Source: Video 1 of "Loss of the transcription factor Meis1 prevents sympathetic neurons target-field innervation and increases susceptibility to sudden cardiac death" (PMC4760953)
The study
The authors inactivate Meis1 in the mouse peripheral nervous system and examine heart rhythm, the development of sympathetic neurons, and the transport of endosomes inside their axons.

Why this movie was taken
It is a wild-type (control) recording, made for comparison with Meis1-inactivated neurons. Explants of superior cervical ganglia from mouse embryos (about E16) were cultured with Ngf, electroporated after 24 h with a Rab5-GFP plasmid, and filmed 24 h later on a confocal microscope at 37°C. Green is Rab5-GFP, which marks early endosomes in the axons. Single panel, one channel. The acquisition lasts 2 min; the file has 40 frames, but the frame interval is not stated. No clock or scale bar is visible in the first and last frames. The paper does not say which end of the field is nearer the cell body, so left and right cannot be assigned to anterograde or retrograde.

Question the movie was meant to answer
How do Rab5-GFP endosomes behave over 2 min in wild-type sympathetic axons: do they change position, and if so how, in which direction and how fast?

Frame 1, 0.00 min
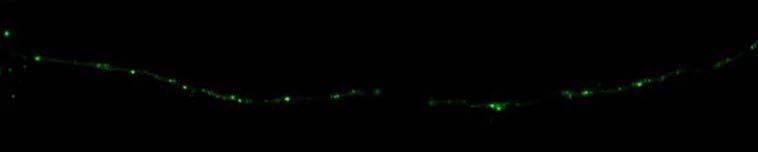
These sympathetic axons depend on Ngf, which in the animal is released by target tissues far from the cell body. Known from other work, Ngf bound to TrkA is internalized at the axon and first enters early endosomes; in mouse sympathetic neurons most of the TrkA then travelling to the soma rides in multivesicular bodies, with much less in Rab5-positive endosomes (PMC5811214). The small GTPase Rab5, in its GTP-bound form, recruits the tethering and fusion machinery to early-endosome membranes. In hippocampal axons Rab5 endosomes range from stationary to fast and run both ways, with more fast runs toward the soma (PMC6385319); dynein and kinesins drive such movement. The recording will show how much of this traffic a wild-type axon sustains over 2 min, as the baseline for Meis1-inactivated neurons.

At the start, the axon holds many early endosomes along its length, seen as Rab5-GFP puncta of unequal brightness, some alone and some in tight clusters. The brightest are probably larger endosomes or several lying too close to resolve. A fainter signal between puncta probably comes from cytosolic Rab5-GFP or small vesicles, and traces the thin shaft. Near the middle, labelling falls almost to nothing; the axon may leave the focal plane or hold few endosomes there, and a break cannot be excluded. One frame cannot tell moving endosomes from parked ones, and soma and tip directions are unknown.

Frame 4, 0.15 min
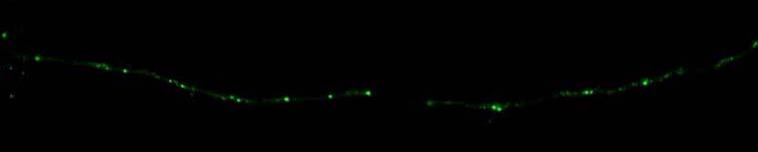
The axon is already moving a minority of its early endosomes while most stay parked. The Rab5-GFP endosome bordering the unlabelled gap steps steadily away from it, by about two of its own widths in all, and its nearest distinct neighbour shifts the same way by about one width. Another, near the far end of the same stretch, travels the same way early, then stalls and slips back slightly. Beyond the gap, a bright endosome creeps in the opposite direction, so if this is one continuous axon, traffic runs both ways. Bright endosomes farther along both stretches hold position, which rules out drift of the whole axon and points to transport of individual endosomes, probably by dynein and kinesin along microtubules. The stationary ones may be tethered or held between opposing motors.

The endosome leaving the gap becomes several times brighter and also sharper as it goes. It is probably rising into focus, which slightly favours an out-of-focus stretch over a break, although fusion with a neighbour could also add signal. Without a scale bar, speed cannot be converted to micrometres.

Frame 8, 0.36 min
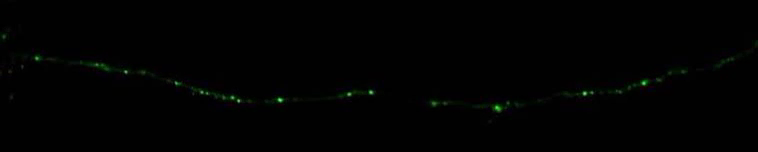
The axon now runs traffic both ways within one stretch, so bidirectional transport no longer depends on assuming continuity across the gap. One bright Rab5-GFP endosome creeps away from the gap and then stops. Its neighbour waits, then dashes toward the gap by about three of its own widths between successive frames before slowing. This wait-then-run pattern fits intermittent motor engagement, probably dynein for one direction and kinesin for the other, though two bundled axons could also carry opposite traffic.

Farther from the gap, two endosomes converge into one elongated, then compact, spot. Rab5 promotes early-endosome fusion, but overlap below the resolution limit would look the same. Nearby, a faint endosome brightens, and by the next frame two puncta lie closer to the gap; one may be that endosome after a run, but its identity is uncertain.

Across the gap, a bright pair also becomes hard to separate, while many other endosomes remain parked.

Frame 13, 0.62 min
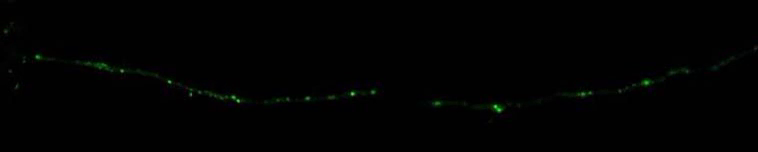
The axon splits one bright endosome spot, while the spot formed earlier by two converging endosomes moves off as a unit. The one that splits is the spot that had crept away from the gap and stopped: it creeps back toward the gap for two frames, then abruptly gives way to dimmer Rab5-GFP puncta. Some signal remains near its last position, and another punctum lies about three spot-widths nearer the gap, creeps on and brightens. Together they hold most of the lost signal, so either two overlapping endosomes were pulled apart or one divided; a faint neighbour already on the gap side could also have brightened as the spot dimmed.

The converged spot stays compact, waits, then runs nearly two of its own widths away from the gap. Moving as one fits fusion or tethering, though two unresolved endosomes could share a track. Another endosome near the gap slips back slightly, then advances toward it, as expected if opposing motors alternate.

Across the gap, a small endosome travels away from it until it can no longer be distinguished from a brighter, nearly stationary one, either docking, fusing or simply overlapping. A nearer bright cluster now resolves into two adjacent endosomes, while many others stay parked.

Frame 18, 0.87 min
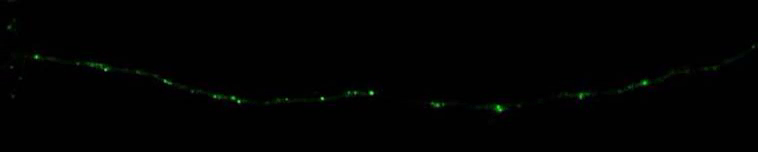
The axon keeps a few early endosomes in stop-and-go transport while most stay parked. On the stretch before the gap, one Rab5-GFP endosome jitters back and forth by up to about its own width per frame, then runs roughly three widths toward the gap in the last frame step. Farther from the gap, another travels the opposite way, slips back briefly, then resumes faster. Pauses and small reversals followed by runs suggest motors engaging intermittently or opposing ones alternating, probably dynein and kinesin.

Closer to the gap, faint endosomes appear to advance until they meet a bright one. The cluster then spreads: for a single frame two puncta lie farther toward the gap and a small one stands just off the shaft, probably in a short side process or a crossing neurite. After that, two dimmer puncta stay close together at the site. This again favours transient contact or overlap over lasting fusion, although exchange of membrane or fission cannot be excluded, and identities are lost within the cluster.

Across the gap, the bright pair becomes hard to separate again without leaving its site, while other bright endosomes there remain nearly stationary.

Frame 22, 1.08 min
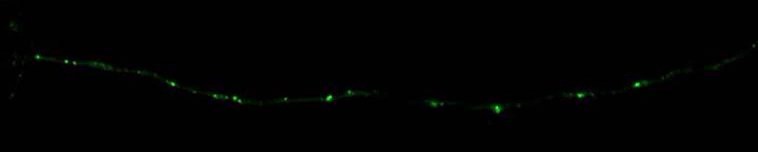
The axon sends a large early endosome into reverse and brings it to another. The bright Rab5-GFP endosome beside the gap, which had been advancing toward it, turns back, starts slowly and then covers three to four of its own widths per frame. A faint punctum left behind suggests it passed a smaller endosome on the way, probably on a neighbouring microtubule. It meets an endosome creeping toward the gap, and the two share one bright, elongated spot for two frames. Rab5-dependent tethering or fusion is possible, but earlier contacts came apart. The reversal fits a switch in the dominant motor, between kinesin and dynein.

At the far end of this stretch, an endosome waits, runs away from the gap and stops; a second closes in behind it. The second is probably the endosome that was already running this way, having crossed the crowded cluster without stopping, though crowding leaves its identity uncertain. Another creeps toward the gap. Across the gap, a long-parked bright endosome finally steps toward it, leaving fainter signal at its old site, so parking can be a temporary state. Most others remain in place.

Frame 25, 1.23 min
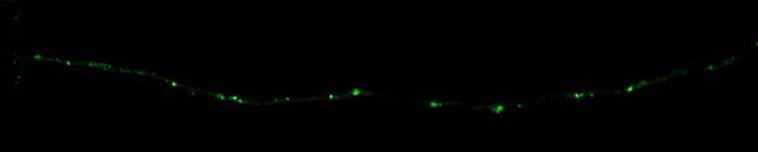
The axon separates the endosomes that had just met, again favouring transient contact or overlap over lasting fusion. The shared elongated spot resolves into two Rab5-GFP endosomes: a compact one that stays put and a larger one that travels toward the gap, covering about two of its own widths per frame. The compact one matches in size and brightness the endosome that had crept in, and the traveller is wider and carries more signal, so the large endosome has probably reversed a second time while the small one stopped; overlap still prevents certainty. The return run is about half as fast as the earlier dash away from the gap, and steadier, perhaps because a different motor pulls it. The traveller then reaches a smaller endosome near the gap, and by the last frame their signals form one broad, irregular spot, too recent to call docking or fusion.

At the far end of this stretch, the pair running away from the gap breaks up: the leader advances and is lost among fainter signals, while the follower slows almost to a stop. Across the gap, the formerly parked endosome continues toward it, then halts. Most others stay parked, so motors are probably engaging on individual endosomes.

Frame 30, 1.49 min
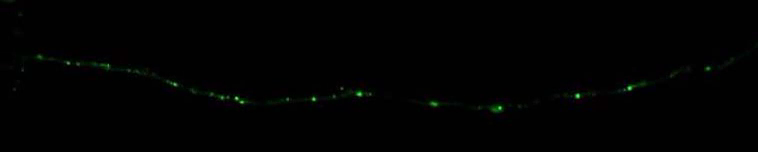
The axon breaks up its latest endosome cluster and sends a waiting endosome back into transport. Beside the gap, the broad spot compacts, then a small endosome separates from it and moves away from the gap within two frames. It stops to one side of the visible shaft, where a small punctum had flashed earlier, so a short side process or a crossing neurite probably lies there. A second small endosome comes in from the gap side, brightens and draws up close to the bright one, which barely moves. The separation again fits transient contact or overlap, although Rab5-positive membrane could also have budded off.

The compact endosome that stayed put after the earlier meeting waits, then runs about four of its own widths away from the gap in one step and slows sharply, as expected if a motor engages briefly. A fainter endosome appears behind it.

Across the gap, the nearest endosome drifts away and returns, with no net progress. Well beyond the still-bright parked pair, a cluster of puncta condenses into one compact spot, by fusion or unresolved overlap. Most others remain parked.

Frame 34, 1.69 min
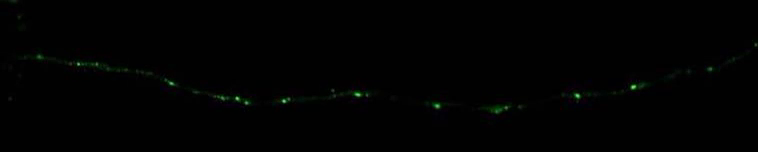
The axon sends the waiting endosome off again, this time past a parked one. The bright Rab5-GFP endosome that had stopped after its single dash stays put, backs slowly away from the gap, then accelerates to more than two and then about four of its own widths per frame. It passes a small stationary endosome without carrying it along, so the two probably sit on separate microtubules. The acceleration fits release of a tether or recruitment of more motors, probably dynein or kinesin.

The small endosome beside the shaft also moves away from the gap, keeping a nearly constant distance from the axon, which favours a thin neighbouring neurite over a short side branch. At the far end of this stretch, two endosomes converge into one spot that persists, by fusion or overlap.

Across the gap, the long-parked bright pair abruptly loses nearly half its peak brightness between two frames, while a small endosome brightens on its side away from the gap and takes up much of the lost signal. One member probably left, so even this pair is not permanently docked. The cluster that had condensed farther on stays compact. Beyond it, one endosome creeps slowly away from the gap.

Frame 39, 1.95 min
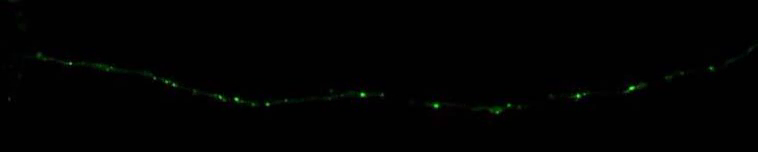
The axon carries an early endosome out of the unlabelled gap and keeps its bright endosome travelling away from it. A faint, blurred punctum inside the gap moves steadily toward the near stretch, sharpening and brightening as it arrives, so the shaft is probably continuous there but out of focus rather than broken. A second faint punctum shows in the other half of the gap.

The bright Rab5-GFP endosome now covers about its own width or less per frame, stalls once, then resumes, leaving the parked endosome it had passed farther behind. An opposing motor, a heavier drag or fewer engaged motors could each slow it. Ahead, a smaller endosome steps toward it, stops and dims, so the two end the interval close but separate.

Farther along, the spot formed early on by two converging endosomes, which has since wandered back and forth, gives way in the last frame to two dimmer puncta, with another beyond them. Its parts were probably tethered or overlapping rather than fused, although fission is possible. At the far end, one endosome creeps away from the gap with a slip back.

Across the gap, the endosome beside the pair's remnant stays just beyond it, and most others stay parked. Over the recording, wild-type endosomes show saltatory transport in both directions; absolute speed and anterograde or retrograde direction remain undetermined.

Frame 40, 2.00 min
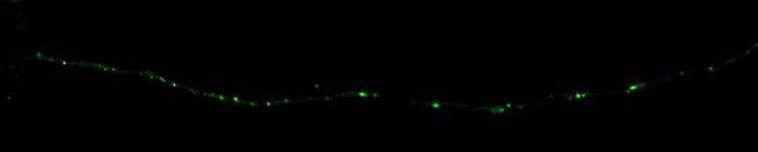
The axon carries its small endosomes nearest the gap onward in this last step, while most bright ones stay parked. The one that came through the gap now lies about two of its own widths closer to the bright Rab5-GFP endosome at the gap's edge, so it has entered this stretch, which again favours a continuous axon. The bright endosome lengthens slightly without clearly moving, from a small endosome overlapping it or the start of a step.

The small endosome beside the shaft, which had kept nearly parallel to the axon, apparently jumps about five of its own widths away from the gap and diverges. A diverging branch or crossing neurite fits, though no shaft is visible around it, and a drifting particle or a different endosome coming into focus cannot be excluded.

Farther along, the two puncta that had just separated move farther apart, as expected if each is pulled on its own. At the far end of this stretch, one endosome steps farther from the gap. Across the gap, the bright endosomes hold position. The recording thus ends with selective, intermittent transport, consistent with motors acting on individual endosomes.

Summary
Sympathetic axons use early endosomes as a first station for internalized Ngf–TrkA; most of the long-range carriers to the soma are multivesicular bodies (PMC5811214). Dynein and kinesin probably move the endosomes seen here. This wild-type axon keeps most Rab5-GFP endosomes parked while a minority make intermittent runs. By 0.15 min a few move while others stay still, so motion belongs to individual endosomes rather than the whole axon. By 0.36 min traffic runs both ways within one stretch, including a wait followed by a dash toward the gap. Between 0.62 and 0.87 min endosomes pause, slip back, meet and separate. Around 1.08 min a large endosome beside the gap reverses and meets a smaller one; by 1.23 min they have separated, and the large one has probably reversed again. From 1.49 to 1.69 min the small one restarts and passes a parked endosome, then slows by 1.95 min. Around 1.69 min a long-parked bright pair across the gap probably loses a member. From about 1.64 min a faint endosome travels out of the gap and enters the near stretch by 2.00 min, so the axon is probably continuous and out of focus there. The axon moves endosomes selectively, consistent with motors engaging intermittently.

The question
The movie answers this partly. Wild-type endosomes do change position, but only a minority at any time. They move by saltatory transport: pauses, creeping, abrupt runs and reversals, in both directions within one stretch (0.36, 1.08–1.23 and 1.49–1.95 min). The fastest runs cover about four spot widths per frame, or 1 to 1.5 widths per second if the 40 frames evenly span 2 min. Slower runs cover one to two widths per frame. Some endosomes that look parked creep by two or three widths over a minute. Without a scale bar, speed in micrometres per second is undetermined, and anterograde and retrograde cannot be assigned. About one frame every 3 s will blur identities: another group needed at least two frames per second to track Rab5 endosomes in axons (PMC6385319). This recording alone cannot show Meis1's effect; in the study's companion movies, a second wild-type axon also shows runs, while two Meis1-inactivated axons hold mostly fixed spots, too few to generalize from.

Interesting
1. Endosome meetings usually came apart, some within seconds (0.87, 1.23 and 1.49 min), one only after about 1.5 min of wandering as a unit (formed by 0.36, split at 1.95 min). These could be tethering with cargo exchange, or only unresolved overlap. I am confident of most separations, but not of physical contact. Two-colour cargo labelling with super-resolution imaging could test exchange.

2. Long-parked endosomes can restart, and a moving one passed a parked one (about 1.69 min). Parking may be a reversible tethered state, with separate microtubules for passing. I am fairly sure of the passing, less so of the cause. Imaging with labelled microtubules and actin, and perturbing actin, could test it.

3. The large endosome's dash away from the gap (1.08 min) was about twice as fast as the following run toward it (1.23 min). Size and brightness suggest the same endosome made both runs, so different motors or loads could explain this, but the two overlapped in between, so confidence is moderate. Microfluidic chambers fixing soma and tip, higher frame rates and acute dynein or kinesin inhibition could test it.

